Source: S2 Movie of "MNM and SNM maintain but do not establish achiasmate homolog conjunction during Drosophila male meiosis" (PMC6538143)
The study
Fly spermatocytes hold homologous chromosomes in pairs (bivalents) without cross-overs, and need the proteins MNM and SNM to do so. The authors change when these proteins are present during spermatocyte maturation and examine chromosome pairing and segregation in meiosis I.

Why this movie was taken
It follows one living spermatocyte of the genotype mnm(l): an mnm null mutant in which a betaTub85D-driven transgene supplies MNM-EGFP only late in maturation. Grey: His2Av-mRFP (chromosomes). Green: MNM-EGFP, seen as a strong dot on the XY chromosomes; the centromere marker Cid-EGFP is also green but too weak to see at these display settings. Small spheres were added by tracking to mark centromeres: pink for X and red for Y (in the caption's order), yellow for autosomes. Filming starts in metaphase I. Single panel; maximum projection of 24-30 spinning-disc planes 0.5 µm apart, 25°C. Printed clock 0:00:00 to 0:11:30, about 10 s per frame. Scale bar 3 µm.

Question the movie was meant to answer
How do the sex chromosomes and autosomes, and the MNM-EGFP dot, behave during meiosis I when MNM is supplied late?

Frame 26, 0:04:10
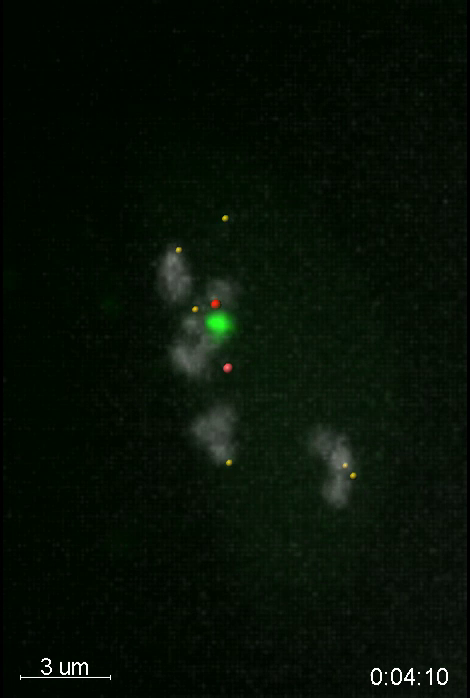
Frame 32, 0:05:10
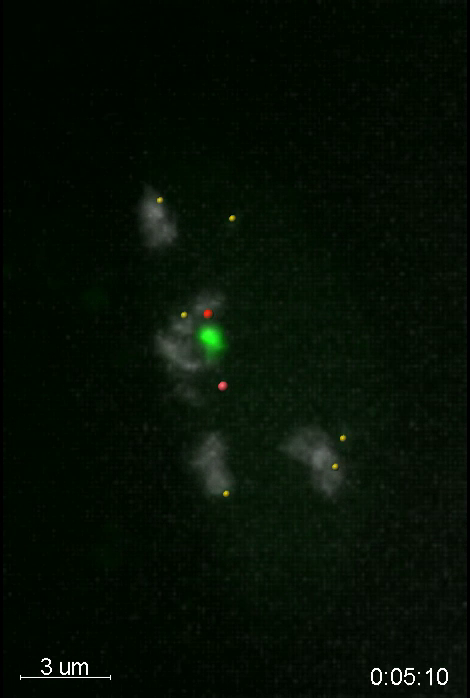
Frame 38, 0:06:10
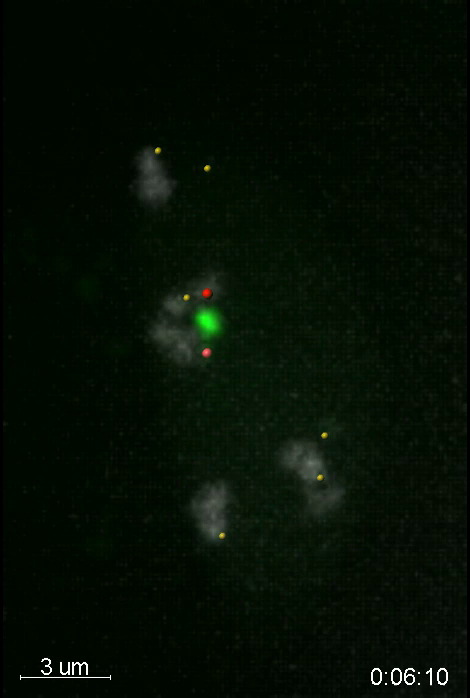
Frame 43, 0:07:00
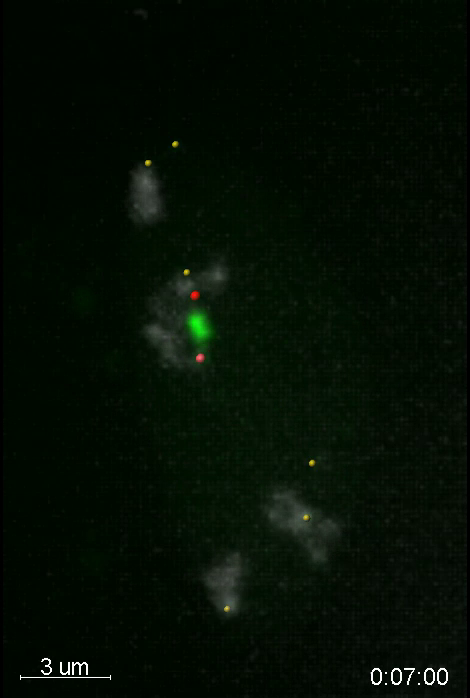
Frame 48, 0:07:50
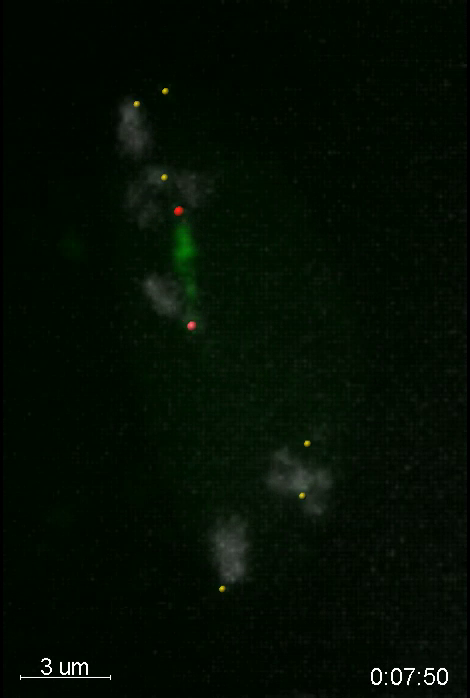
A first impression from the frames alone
Autosomal univalents spread poleward about two minutes before the X-Y joint opens. Seen: from 5:10 to 7:00 the outermost autosomal centromeres spread from about 10.5 to 15.5 µm, while X and Y stay about 1.8-2.7 µm apart around an undimmed MNM-EGFP focus. The focus dims and X-Y spacing passes its earlier maximum only from about 7:20-7:30. Known: in other spermatocytes MNM loss from XY begins with the autosomes' steady poleward movement. Inference: unlinked chromosomes may report an early change in spindle force (more poleward pull, less arm ejection, or spindle lengthening) that a joined bivalent hides until its link is cut. Ordinary shuttling of univalents could also produce it, and the motion is lopsided.

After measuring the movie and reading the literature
Unpaired chromosomes head poleward before joined X-Y splits
In one fly sperm-forming cell, four to five of six tracked unpaired chromosomes move outward together about two minutes before the still-joined X and Y come apart, an order of events close to what is already known for these cells.

The test that would decide this question, many cells with univalents aligned on X-Y opening and with marked poles, cannot be run: only one available film has univalents. Cause is therefore inference throughout.

This spermatocyte has lost autosomal pairing but keeps X and Y joined at the MNM-EGFP dot, so X-Y acts as a clock. The reported movement is there. The widest autosomal centromere distance grows from 10.5 to 15.4 µm between 5:10 and 7:00, while X-Y stays at 1.8-2.7 µm. The dot holds to 7:10 and is at 0.74 by 7:30; X-Y passes its earlier maximum at 7:40. Absolute distances carry a caution: the bar in Fig 4G, which shows the same cell, would make them 0.71 times as large.

Is it more than shuttling? Of 23 overlapping 110 s windows starting in frames 1-23, none had four or more of six markers moving outward; all windows starting in frames 26-35 did. The result survives another axis and removal of the fastest chromosome. But the earlier windows amount to about two independent intervals, single markers had made outward runs of 2.5-3.1 µm before, and the span was already 13.7 µm at the first frame, so part of the spread is a return. One chromosome gives 4.6 of the 11.1 µm, and one stays beside X-Y. X-Y itself shortens rather than stretches, which is not what stronger poleward pull on a joined pair would simply predict.

The order of events is familiar. In the S1 cell, with paired autosomes, chromatin stretches by 23:45 and parts by 25:00, while the dot falls by half only at 26:40-27:05. PMC7529252 reports slow poleward movement 1-2 minutes before dot loss, with X-Y lagging. In mnm nulls, 32% of 96 univalents move poleward before the inferred transition (PMC5957430). The source paper notes an X-Y lag under MNM-EGFP overexpression but does not measure this spread; Fig 4G starts at movie 7:00, which the authors call the last metaphase frame.

I favour an ordinary autosomes-first start of anaphase with X-Y delayed, at about 55%, over late settling of univalents at about 35%. The idea that a joined bivalent hides the early force has mixed support: S1 autosomes stretch early, X-Y here does not. What remains new is small: coordinated univalent movement timed against a closed X-Y, in one cell. Published tef films, which have the same configuration (PMC9612826), could test it directly.

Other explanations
1) Late settling or shuttling of univalents that happens to precede anaphase, about 35%. For: span was 13.7 µm at 0:00, then shrank; single earlier outward runs reach 2.5-3.1 µm; about seven excursions per kinetochore pair in mnm mutants; 32% of univalents (n = 96) move poleward before the inferred transition; most end near poles. Against: 0 of 23 earlier overlapping windows match, but these hold only about two independent intervals, so chance is not excluded. 2) Release of a contact between X-Y and the lower autosome, about 5%. For: a faint chromatin tag in f31-36 and X-Y drop 2.66 to 1.90 µm in one frame as that autosome speeds up. Against: dark gap between them from f20; the effect survives leaving that autosome out; the X marker jump may be re-marking. 3) Tilt, drift or spindle lengthening, about 5%. Against: X-Y and green ellipse do not lengthen; the ellipse is a weak pole proxy and z is unknown.

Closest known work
Nearest: PMC7529252 (opened): with normal bivalents, slow poleward movement begins 1-2 min before UNO-EGFP dot loss; MNM-EGFP dot loss starts with rapid steady autosome movement and X-Y lags. Same: order and lead. Differs: linked, stretching autosomes. PMC5957430 (opened): in mnm nulls 32% of 96 univalents move poleward before an inferred transition; X-Y lags in normal cells. Differs: no intact X-Y clock in mnm nulls; tef cells had one, used there for sister-kinetochore splitting. PMC9612826 (opened): tef cells with univalents, joined X-Y and MNM-EGFP; univalents settle near poles, conjoined autosomes part slightly ahead of X-Y. Its kinetochore speed plot could not be viewed and might show or refute the spread. What is left as new: coordinated outward movement of several univalents timed against a closed X-Y, in one cell. PMC9767379 and PMC4847790 seen only as search openings.

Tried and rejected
Tilt or spindle lengthening: not supported by X-Y length or green ellipse. Dependence on the chosen axis or on one chromosome: result holds with a vertical axis and with the fastest marker left out. Clock gaps: printed times fit 10 s per frame. Chromatin tether: gap already dark. A p value from windows: rejected, since only about two earlier windows are independent. S1 as replicate of the univalent spread: rejected, no univalents.

